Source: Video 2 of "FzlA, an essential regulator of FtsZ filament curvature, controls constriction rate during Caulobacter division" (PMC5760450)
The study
The authors make point mutants of FzlA, a protein that binds the tubulin-like division protein FtsZ, and compare how cells carrying them grow and divide.

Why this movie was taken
It is one of four matching timelapses (wild type and three fzlA mutants) used to follow single cells through division. This one is identified from the caption number and file order as the fzlAUN1 strain, in which a mutant fzlA (P131A) is the only copy of the gene; no label in the frames confirms this. Swarmer cells were isolated by synchrony and placed on a 1% agarose pad made with PYE medium. Single panel, phase contrast, 100x objective, no fluorescent marker; cells appear dark on grey. One image every 5 min, played at 8 frames per second. The methods state 3 h of imaging, but the file has 55 frames, so the total duration is unsure. No clock or scale bar is visible in the frames shown.

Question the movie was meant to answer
How do cells of this strain change in length and in width at midcell as they grow and divide, and with what timing?

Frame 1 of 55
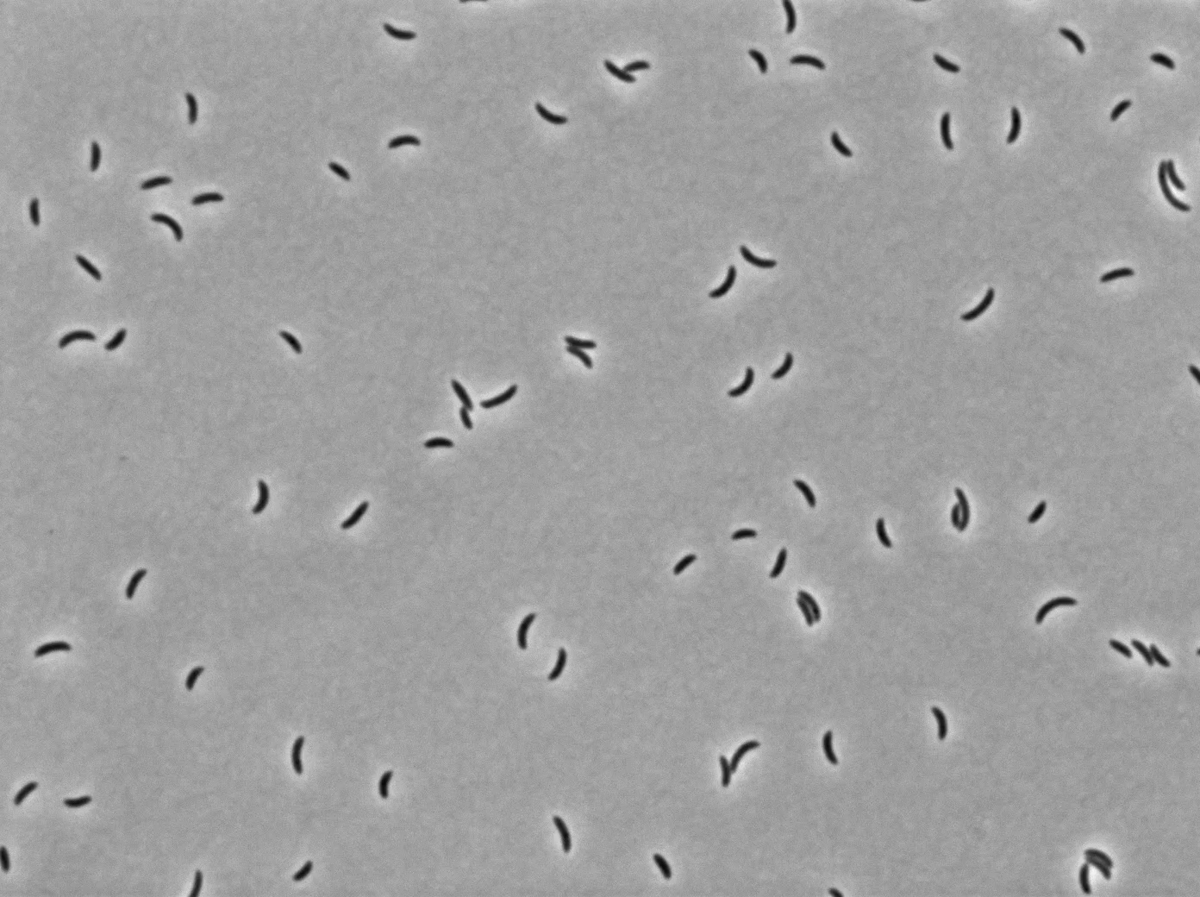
Each of these dark, curved rods is a single *Caulobacter crescentus* cell, seen by its density alone. The curve comes from crescentin, known to form a filament along the inner side of the cell. Synchrony selects swarmer cells, the flagellated G1 daughters, which must differentiate into stalked cells before replicating their DNA and dividing. In wild type, MipZ gradients extending from the poles then confine FtsZ to midcell, where its ring recruits enzymes that build new wall and draw the envelope inward. FzlA binds FtsZ, curves its filaments in vitro and is essential for division. Here the only copy is probably the P131A mutant, so the movie tests how well altered FzlA supports constriction: how fast the waist narrows and how long the cell becomes meanwhile.

At the start, the cells are mostly short, smooth crescents without a clear midcell waist, as expected before constriction. Their lengths already differ, with a few arcs roughly twice as long as the shortest cells; these may be larger newborns or cells further along in the cycle, so the synchrony may be imperfect. Most cells lie apart with room to grow; a few touch side by side, which a single frame cannot distinguish from recent sisters. Flagella, stalks and the FtsZ ring are not resolved, so cell stage is inferred from shape and the isolation method.

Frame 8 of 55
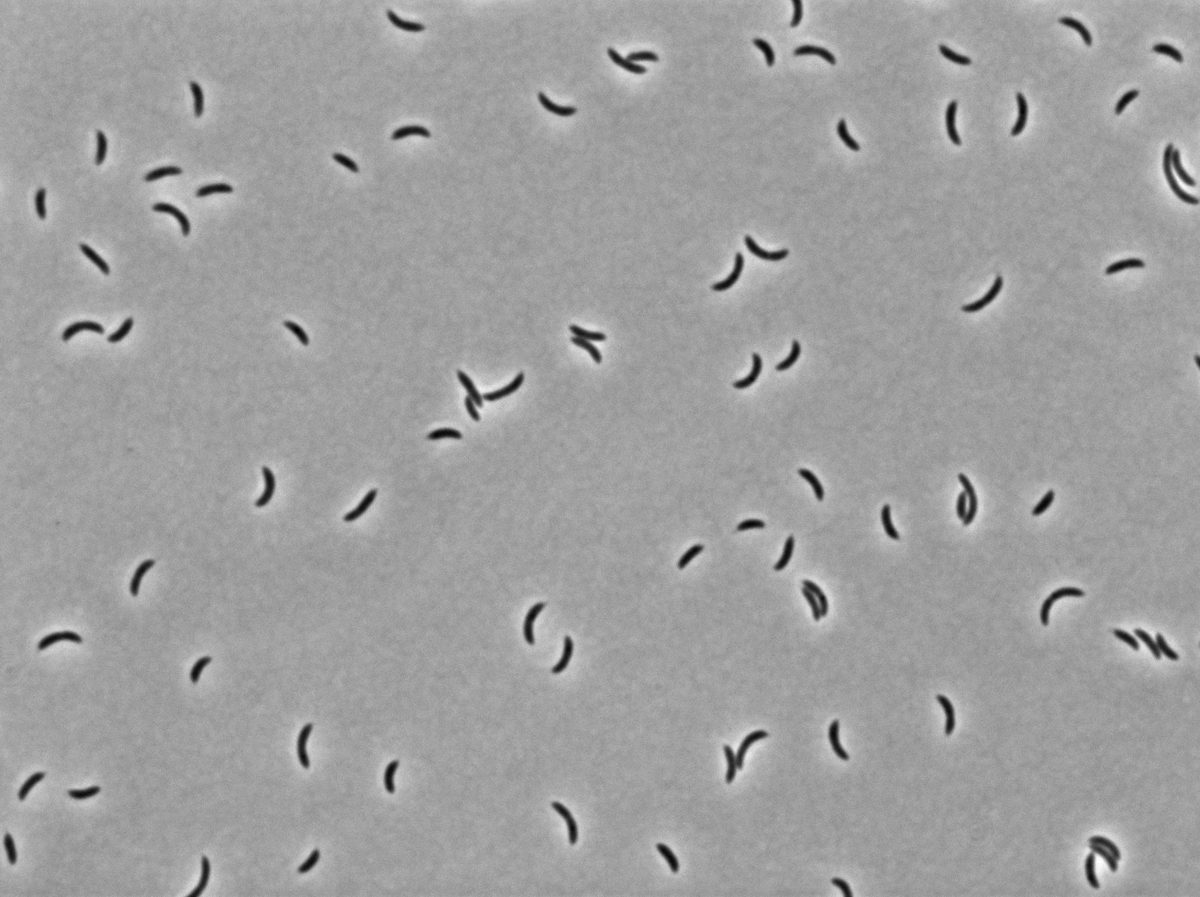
The cells are adding wall along their length and have barely begun to constrict. Over these 35 minutes, isolated cells of all starting sizes lengthen steadily, by about 21% (mostly 15 to 26%), while width changes by only 1 to 2%. None divides and even the longest arcs show no obvious midcell waist, although a few of the longer cells are perhaps a tenth narrower there by the end. Several long cells become more obviously curved as they extend, consistent with crescentin biasing wall growth so that the outer side lengthens more.

In wild type, this window spans the swarmer-to-stalked transition, when CtrA is cleared, replication starts and FtsZ accumulates; its midcell ring first directs elongation there, before inward growth. These cells are probably at that stage, but neither the ring nor the site of insertion is visible. They lengthen at least as fast as cells in the matching wild-type movie (about 17% over the same time), which argues against a general growth defect, as expected if FzlA acts mainly at constriction. Touching cells each lengthen without separating.

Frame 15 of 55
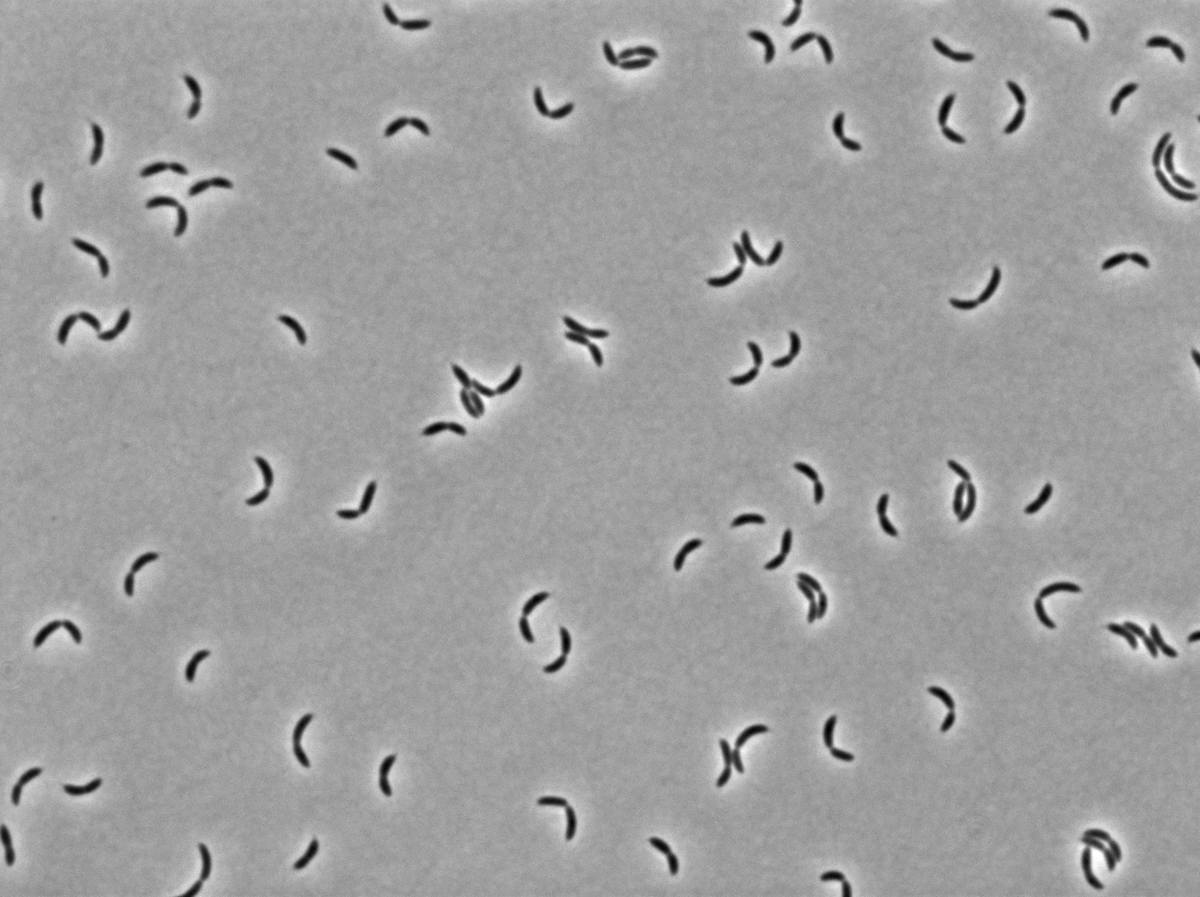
Most cells have entered constriction: the division machinery is now building wall inward near midcell and drawing the envelope with it. Waists become clear in the longer cells about 15 to 25 minutes into this interval, and the waist then narrows from three quarters to about half of the flanking width within roughly another 10 minutes. By the end, about four in five isolated cells have a waist. The shortest third are the exception, at most faintly narrowed. Onset therefore follows starting length closely, which fits mixed cell-cycle stages or birth sizes.

The waist lies slightly off-centre, leaving the shorter half about 44% of the length, as in wild type, where the stalked daughter is usually larger. Many cells also fold sharply there, probably because the thinning bridge becomes a flexible hinge as the halves extend; uneven inward growth is another possibility.

FtsZ and FzlA therefore support substantial constriction in this strain. Phase contrast cannot show whether the cytoplasm is already sealed, and most halves remain end to end.

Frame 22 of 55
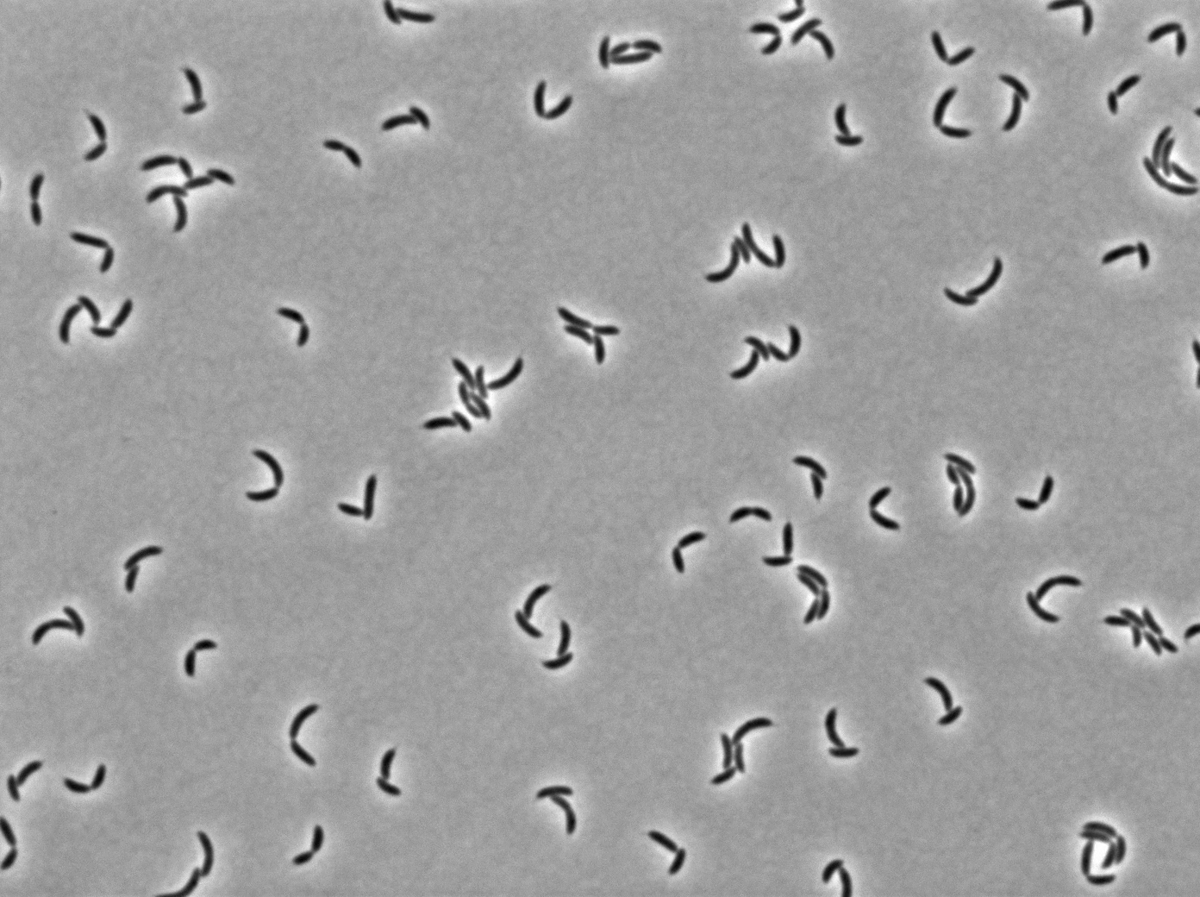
Many of the early-constricting cells now finish division: the last envelope bridge between their halves has probably been cut. Their daughters no longer meet strictly pole to pole. In several pairs one new pole slips past the other or abuts its sister's side, first seen about 10 to 20 minutes into this interval, which a continuous bridge would hardly allow. Folding usually comes before this offset, supporting the hinge idea. Growth against agarose probably pushes the freed daughters past each other; they stay in contact, so the pad likely holds even any flagellated swarmer daughters.

The shortest cells, which had at most faint waists, now constrict and bend, and a few remain only shallowly pinched. Their delay therefore reflects later onset, not failure to divide. The presumed mutant FzlA carries most of the population through constriction, but somewhat slowly: the step from first detectable narrowing to a waist half the body width takes about 25 minutes, against about 20 in the matching wild-type movie, and these cells are about 8% longer when they reach it. Separated daughters keep lengthening, with no clear second-round waist yet.

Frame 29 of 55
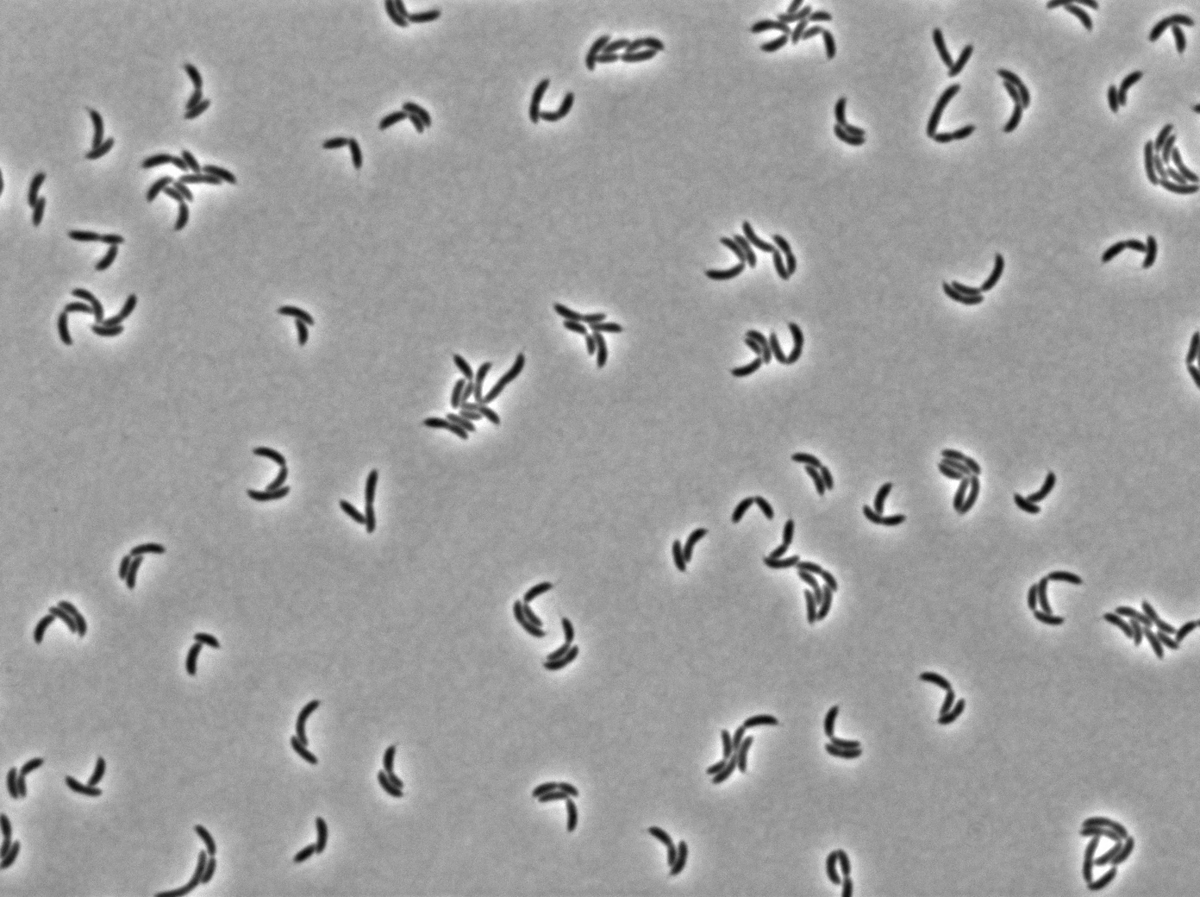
The longer daughters have already gone on to a second division. In most families the longer sister develops a waist or bend about 10 to 25 minutes into this interval, only some 25 to 40 minutes after the first offsets, and by the end the leading ones have nearly parted, with a new pole slipping beside its sister in a few; these families read as three bodies. Most shorter sisters stay smooth. This fits known *Caulobacter* asymmetry: the stalked daughter, usually longer, can start replication at once, and sometimes even before its mother separates [PMC11474046], while the swarmer daughter must first clear CtrA and differentiate. Stalks are not visible, so that assignment rests on length.

The presumed mutant FzlA therefore supports repeated rounds of constriction, with no filament seen and no obvious change in body width. The first-round sisters also slide alongside each other, new poles passing as both elongate, which strengthens the case that their bridge has been cut. Late dividers reach this offset now, while a few pairs remain end to end.

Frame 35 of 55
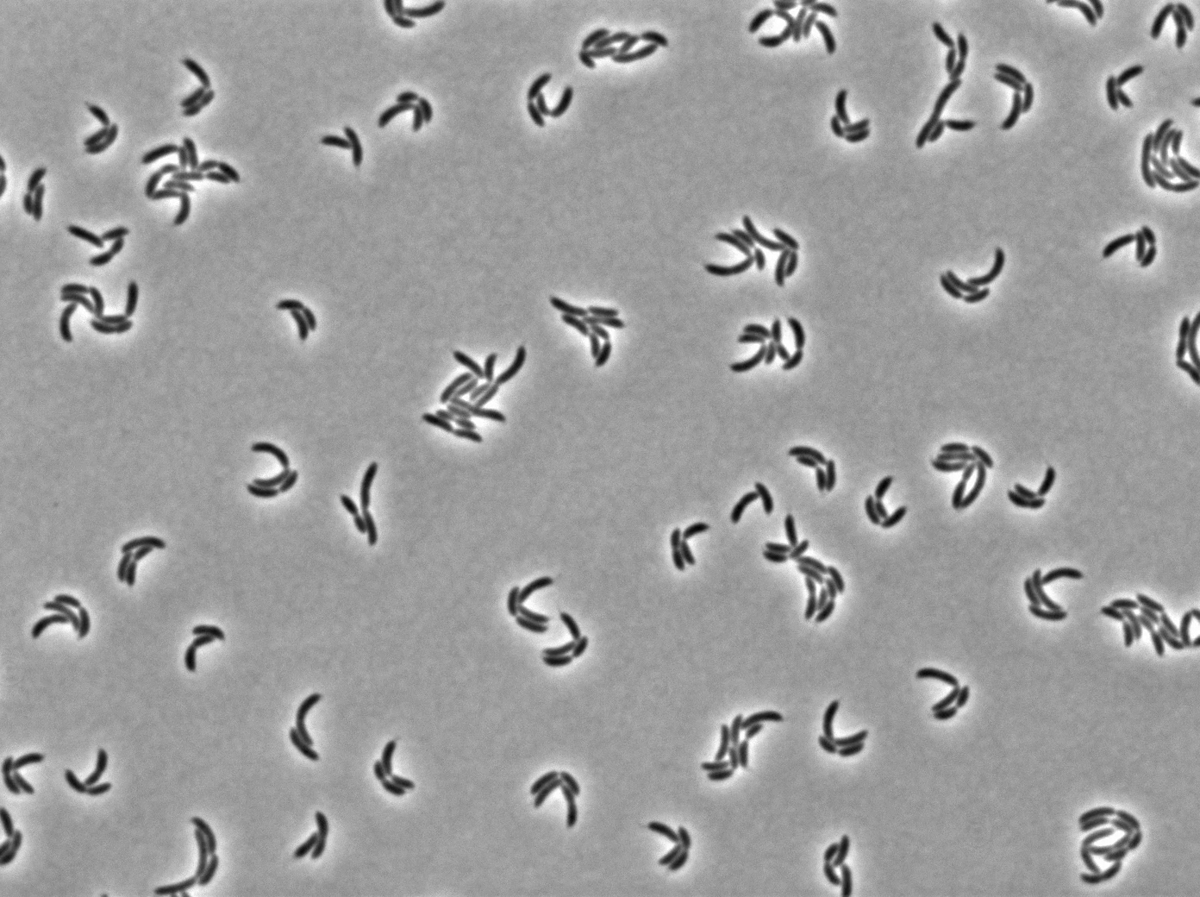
Both sisters are now dividing in most families: the longer ones finish their second division and most shorter ones follow within the same interval. The longer sisters' waists deepen, then their halves bend apart or slip alongside each other, mostly in the first 20 minutes. Those separations come about an hour after the same families first parted. This confirms that the earlier bends were real constrictions rather than overlap.

In most families viewed closely the shorter sister also narrows and nearly parts here, about 10 to 35 minutes behind its longer sister, which brings those families to four bodies; a few short sisters remain smooth arcs. That lag fits a swarmer daughter having to differentiate before replication, although starting length alone could also set it.

Width away from the waist barely changes, so in these families envelope growth and division remain balanced with the presumed P131A FzlA. The families tighten into side-by-side clusters as growth against the pad pushes neighbours past one another.

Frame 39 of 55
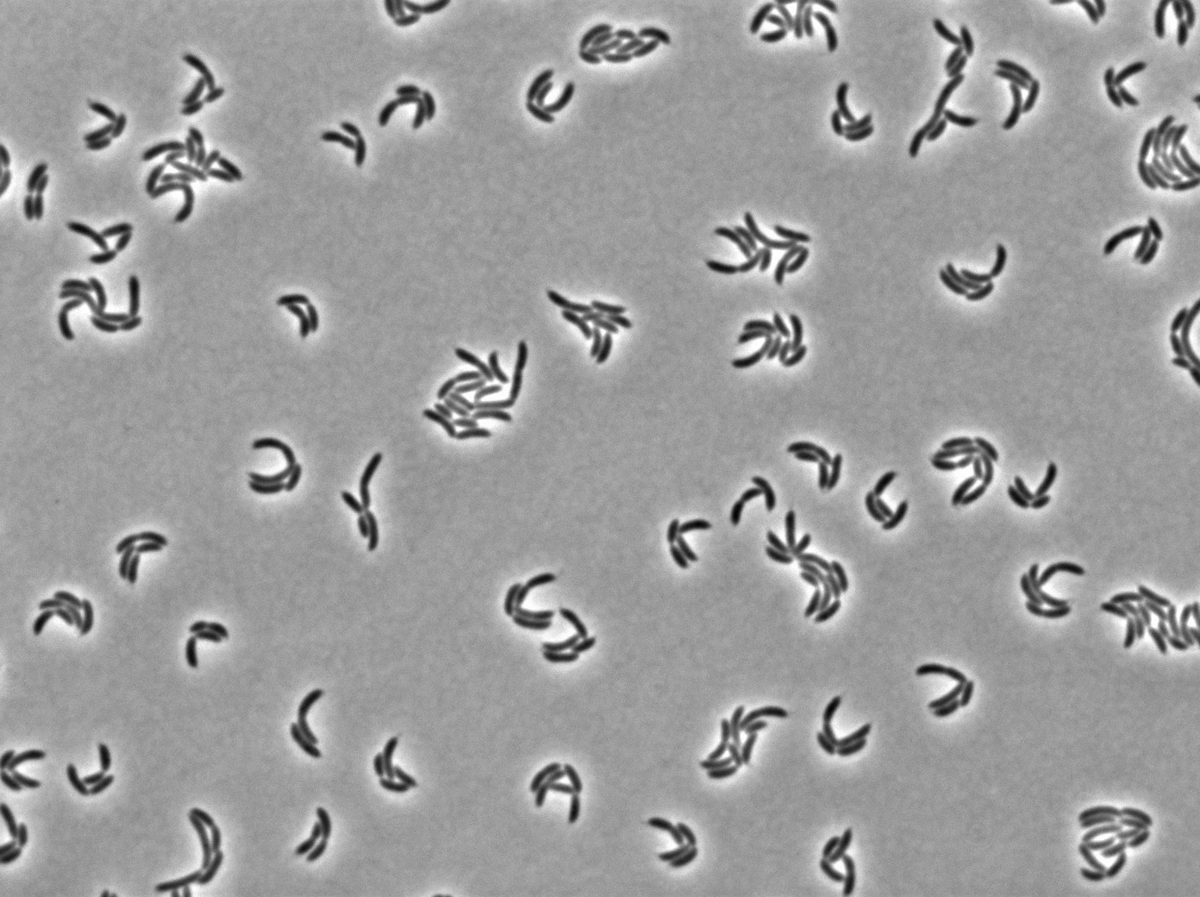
The cells that divided first are now entering their third division. In several families the leading body, the longer product of the second division, narrows or folds partway along, some 55 to 70 minutes after its previous waist appeared. Such regular return to division is what a stalked cell is known to do, since it can restart replication without a swarmer phase; that identity is inferred from timing and size. Meanwhile the slowest families, mostly from the smallest founders, complete their second round as their shorter sisters fold.

Growth also rearranges families in sudden steps. A long arc at the edge of a large cluster, already pinched partway along, swings outward within one five-minute step, and its halves then bend apart. Elongation against touching cells and agarose probably stores bending stress that the thinned bridge releases.

The presumed P131A FzlA thus supports a further round in the same lineages, at steady width. Crowding now makes individual waists harder to time.

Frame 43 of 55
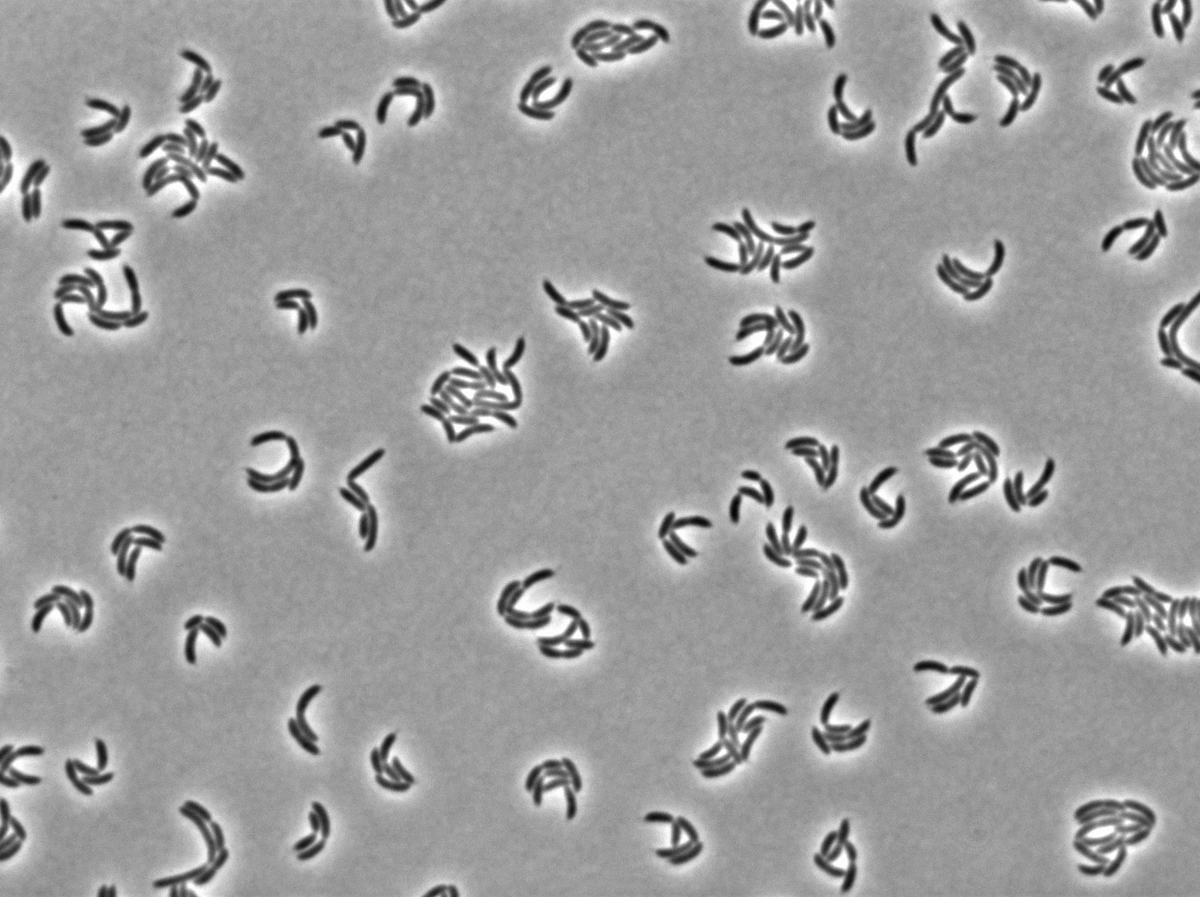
The leading cells now complete their third division, while families founded by smaller cells are still one round behind. In isolated families the arm that had just narrowed folds into a V and its halves part or come to meet at an angle, about 60 to 70 minutes after the second division of the same lineage. In a Y-shaped family, the long upper arm, itself a product of that second division, bends at a point partway along and sharpens over about 10 to 15 minutes, as expected if inward wall growth has thinned the bridge into a hinge. The long arc at the edge of the large cluster now reads as separate bodies, so a loosening division bridge probably caused its earlier swing.

Repeated division at this pace in one lineage, beside slower sisters, is the pattern expected of a stalked mother cell shedding swarmer daughters, although birth size could contribute. The presumed P131A FzlA therefore carries the same lineage through three constrictions. Most short-lived side branches only lengthen in this interval.

